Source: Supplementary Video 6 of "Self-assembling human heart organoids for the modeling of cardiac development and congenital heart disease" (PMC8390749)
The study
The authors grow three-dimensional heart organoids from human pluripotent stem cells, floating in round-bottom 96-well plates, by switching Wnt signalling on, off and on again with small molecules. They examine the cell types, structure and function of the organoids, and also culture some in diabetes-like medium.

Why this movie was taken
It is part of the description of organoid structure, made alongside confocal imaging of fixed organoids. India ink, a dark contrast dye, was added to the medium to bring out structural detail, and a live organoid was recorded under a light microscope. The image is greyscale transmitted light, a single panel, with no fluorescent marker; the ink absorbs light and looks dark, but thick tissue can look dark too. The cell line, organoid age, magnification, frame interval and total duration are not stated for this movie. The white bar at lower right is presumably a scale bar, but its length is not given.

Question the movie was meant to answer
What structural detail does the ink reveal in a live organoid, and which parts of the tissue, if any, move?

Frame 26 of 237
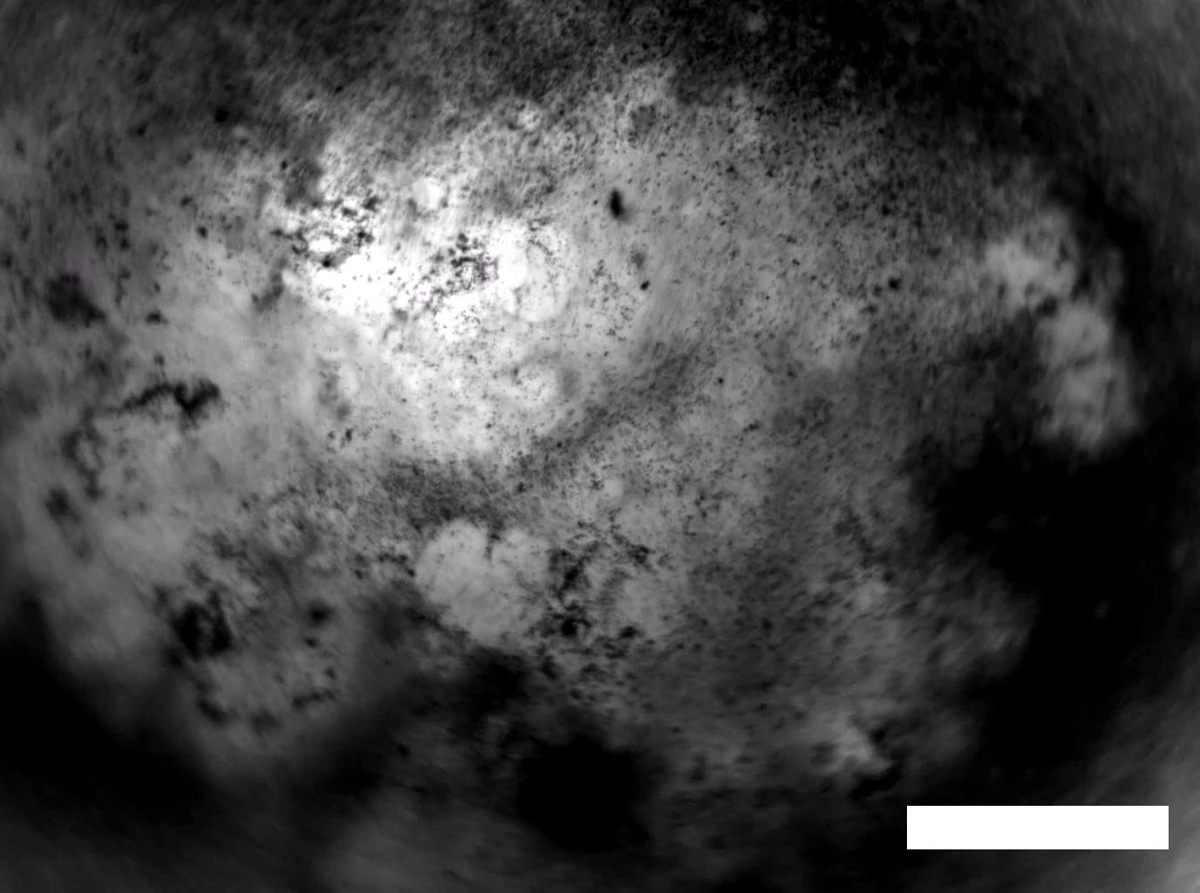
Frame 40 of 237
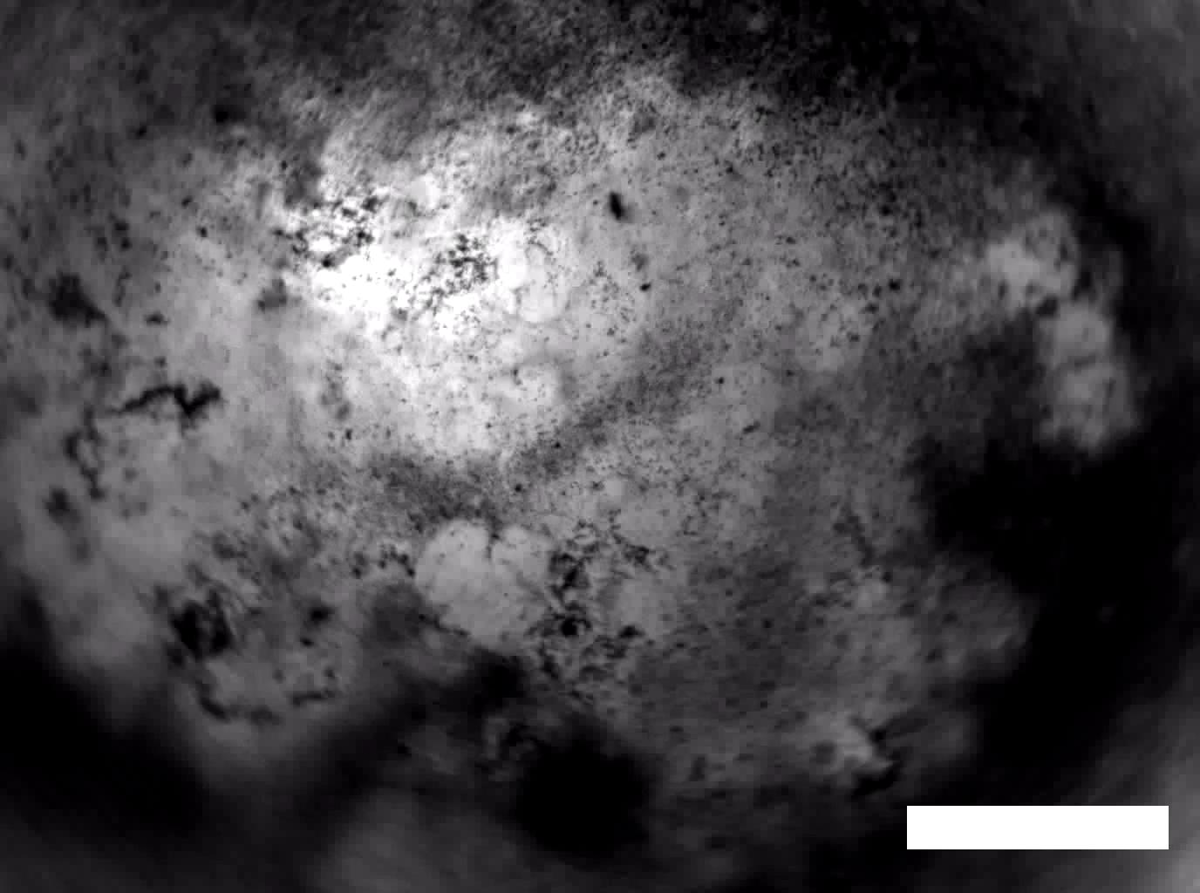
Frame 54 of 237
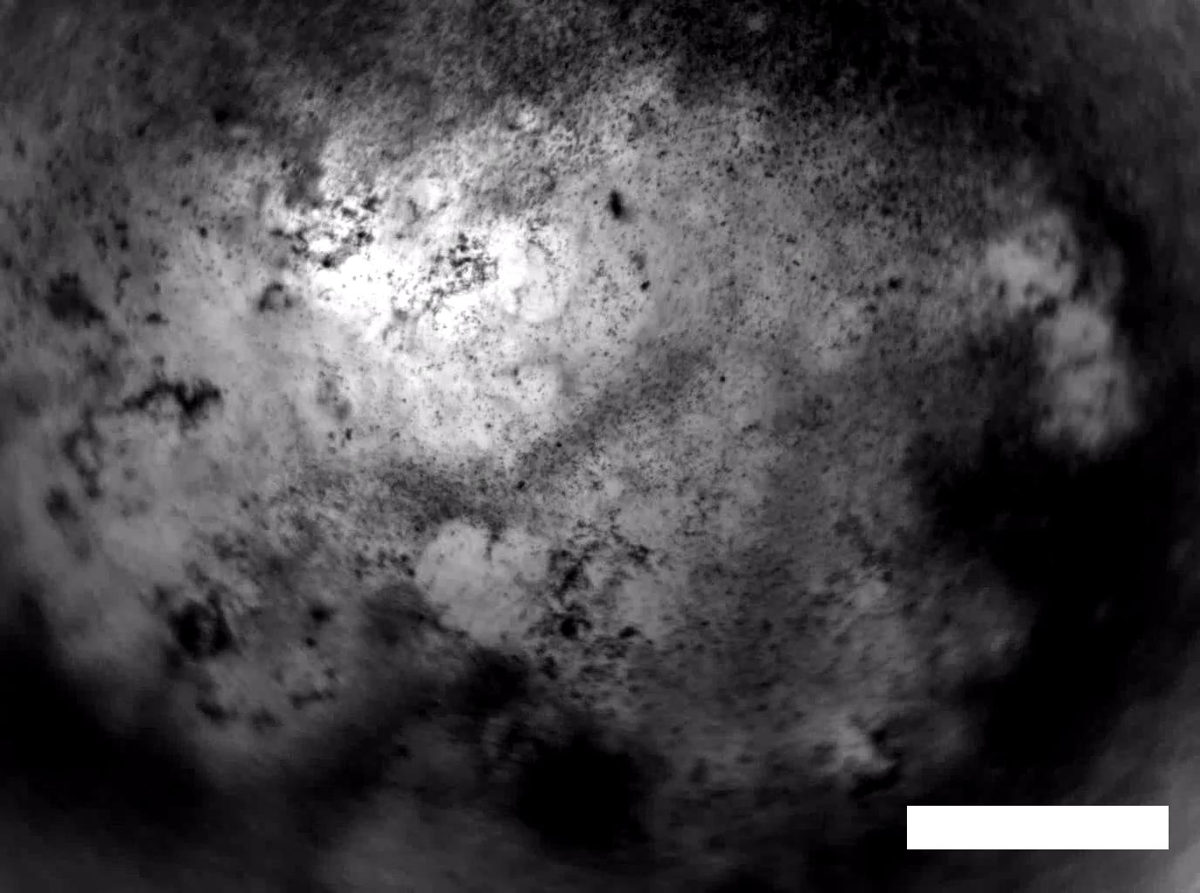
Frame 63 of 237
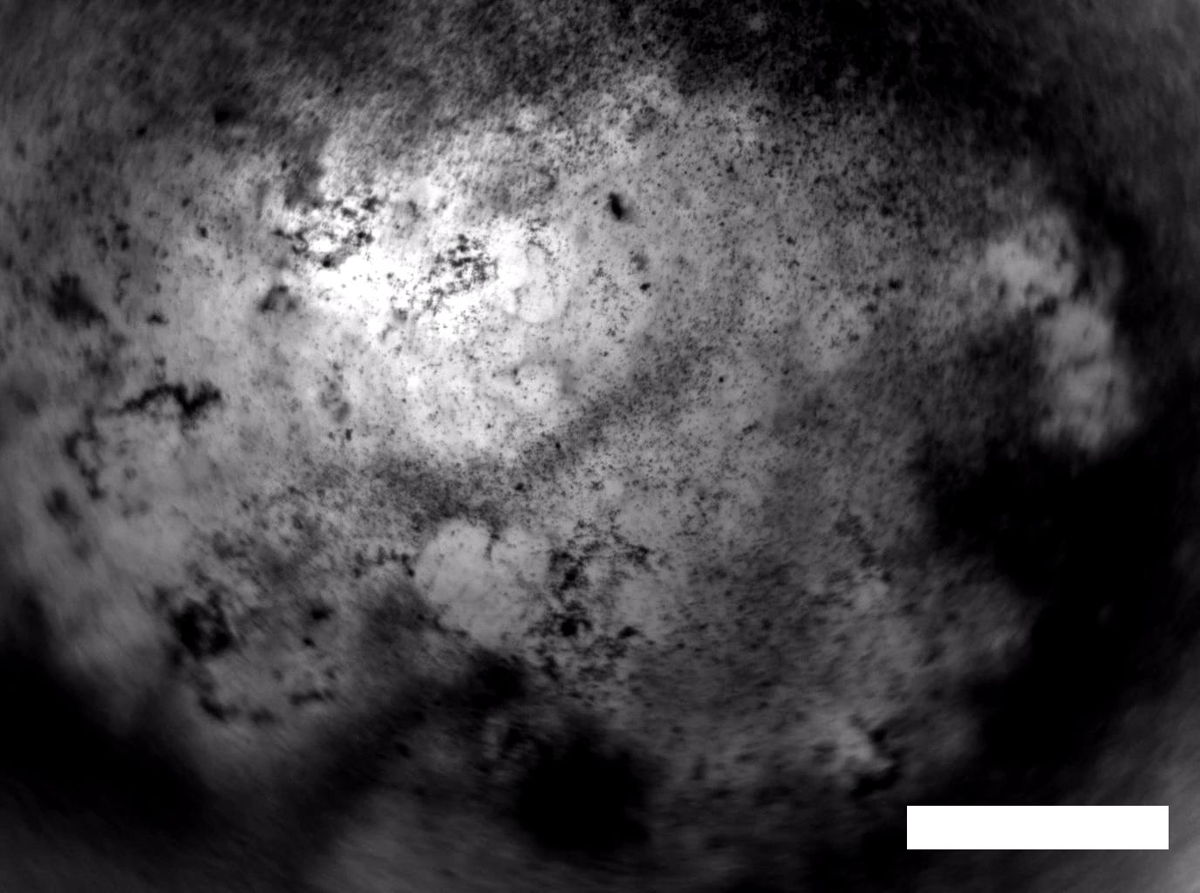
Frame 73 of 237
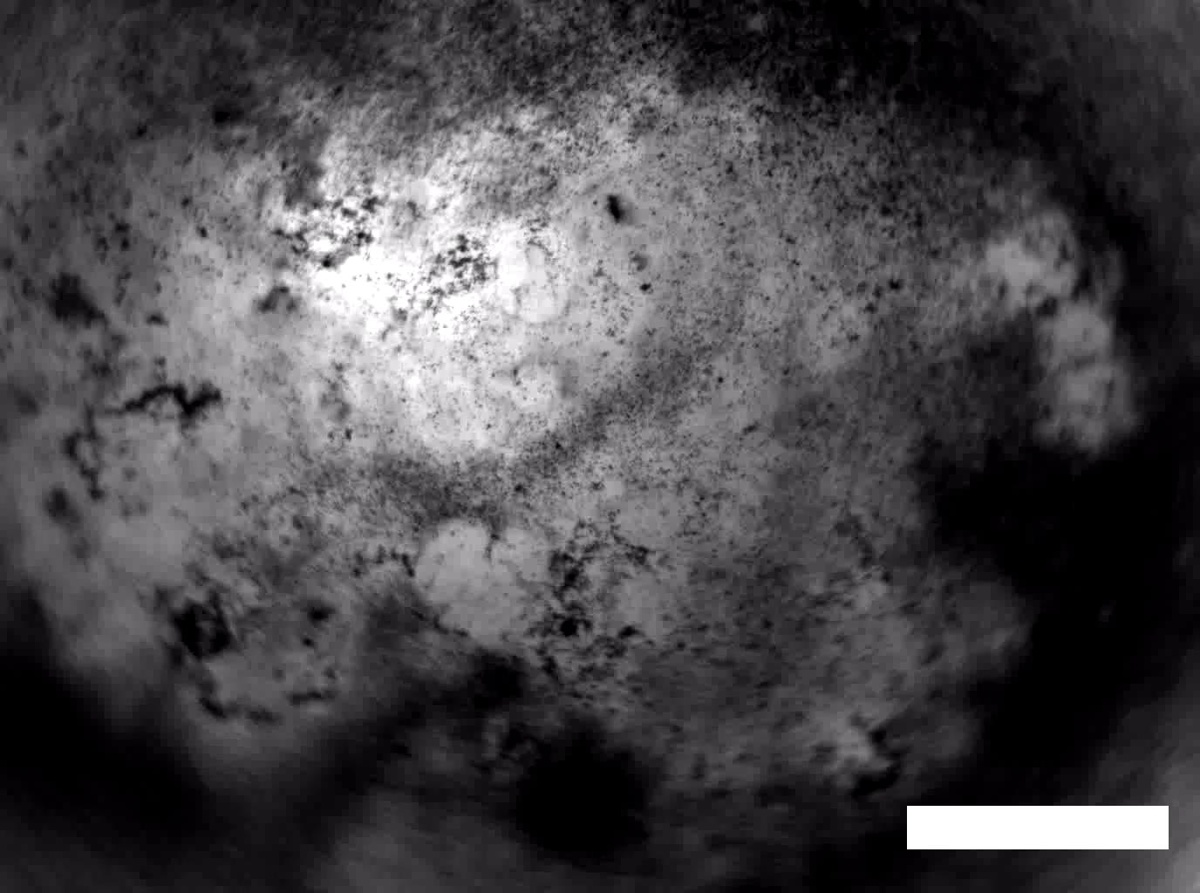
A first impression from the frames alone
Tissue that relaxes early recoils past rest while the dense margin is still contracted, then creeps back. Frames: after each beat the flank marks (and slightly the speck) overshoot their resting places. The dense margin relaxes about two frames later without overshooting, and the overshoot decays slowly through much of the pause. The kymograph shows the same sudden displacement and curved slow tail eight times. Established: cardiomyocyte force falls as calcium is cleared, and matrix and soft cells are viscoelastic. Inference: late-relaxing muscle pulls on tissue that has already let go, so the organoid may have regional differences in relaxation, a simple mechanical interaction between zones. Slow focal change could mimic part of the small overshoot.

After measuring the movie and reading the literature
Heart organoid flank over-relaxes, then slowly settles
In one lab-grown heart organoid, after each of 8 recorded beats one flank appears to spread about 2% in area past its resting size and then creeps back, while the slower opposite side simply returns to rest; the cause is untested.

Untested first: no depth, calcium or perturbation data exist for this organoid, so the cause of what follows is not established.

In this one day-15 heart organoid, the two sides of the field do not let go together, and the side that lets go first overshoots. Left-side marks converge at each beat, shrinking that area by about 8%. They then spread to roughly 2% beyond resting area five frames after onset, in all eight beats, and creep back with a time constant near ten frames of a 27-frame cycle. Eleven of 15 usable left marks overshoot by at least 14%; on the right, one of 13 exceeds 10%. Right-hand tissue deforms only about 1%. Activation differs by a third of a frame, half-relaxation by one, and the end of relaxation by two.

The first reader's observation is therefore confirmed with limits. The elongated speck overshoots in only half the beats. Some central marks overshoot too. The black margin cannot be tracked, so the comparison is with textured tissue beside it. The affine fit explains only half of the flank motion and omitted two poorly overshooting marks, but pairs of individual marks also lengthen in every beat.

Drift does not explain it, because each beat is measured against its own rest and the right side stays flat. Compression contributes little in five beats but coincides with 24-47% of the recovery in three. Depth is the serious rival: flank contrast is about a tenth low during the overshoot, and only 7 of 15 left marks closely retrace their contraction path.

The proposed mechanism is partly supported. As the flank passes rest, the right side is still displaced by a third or more of its peak, so it might start the stretch. But its own strain has almost vanished when the flank is most stretched, and the tail outlives it by more than ten frames. Sustained pulling by the tissue I could follow is excluded as the reason for the creep; slow passive recovery, cavity refilling or settling must be involved.

Other movies do not repeat it. Video 1's outline returns to rest; Videos 2 and 3 are not readable for this. A different calcium-reporting organoid has zones with shorter and longer transients, which is circumstantial.

The passages and figures I read use this movie only to show chambers within beating tissue. Weak sarcomeres are known to 'give' in relaxation, and late wall stretches early wall in dyssynchronous ventricles. What remains is a measured instance of a known kind in one organoid, after a short search.

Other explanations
1) Out-of-plane tilt, bulging or rocking with slow settling, about 30%. For: flank contrast is about 7-12% low at +5 to +7 and recovers during the tail; one focal plane; authors say organoids 'slightly bounce off' electrodes. Against: marks on opposite sides of the flank separate by about 1% or more, and overshoot retraces the contraction direction (cosine -0.95 or lower) in 7 of 15 left marks; the other 8 do not retrace it so well, and one continues the same way, which leaves this rival open. Contrast also falls in the thin and right regions.
2) Local cause needing no late neighbour, about 25%: cavity refilling, recoil of the flank's own matrix, slow return of resting tone. It fits the long tail and the nearly unstrained right side better than sustained pull. Untested.
3) Codec lag, about 5%. Image-refresh jumps and colour shifts exist. At the refresh frames I listed by hand, the share of flank recovery is near zero in 5 of 8 beats but 24-47% in the other 3. The right side in the same frames shows no overshoot.
Drift is not the main cause: each beat is compared with its own preceding rest and the right side stays flat.

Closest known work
Nearest, opened: PMC7932984, relaxation of cardiac myofibrils; the fast phase starts when a few weaker sarcomeres suddenly lengthen ('give'). Same: unequal units in series, the early or weak ones lengthen during relaxation. Differs: sarcomeres, not tissue regions; no slow creep back.
Opened: PMC10716988, early-activated ventricular wall shortens and then rebound-stretches in systole when other wall is delayed (62 patients, two-compartment model). Same: early region stretched by late region. Differs: conduction delay, systole.
Opened: PMC10643565 (passages), multifocal motion analysis of hiPSC cardiomyocyte clusters; a method that could test depth.
Not opened, abstract only: PMC9510985, PMC13574337.
Left as new: only the measured instance, a slow-decaying over-relaxation of one flank in one free heart organoid.

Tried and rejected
The first grid tracker returned nothing; downsampled flow and point templates replaced it. Flow in black areas is not trusted: the fixed scale bar shows false motion along its length. Sharpness as a focus test was not decisive and leans partly to the depth rival. Outline tracking: Video 1, 23 sectors, lowest mean -0.08 of peak and late; Video 2, noisy, about 10% brief undershoot in some cleaner sectors; Video 3 sector numbers were cut off in the output, and its edge map shows biphasic motion at some corners that could be rocking. Not done: a beat-by-beat correlation of lag with overshoot, and an injected-motion control for the tracker. OCT and confocal movies were not opened, being structural.

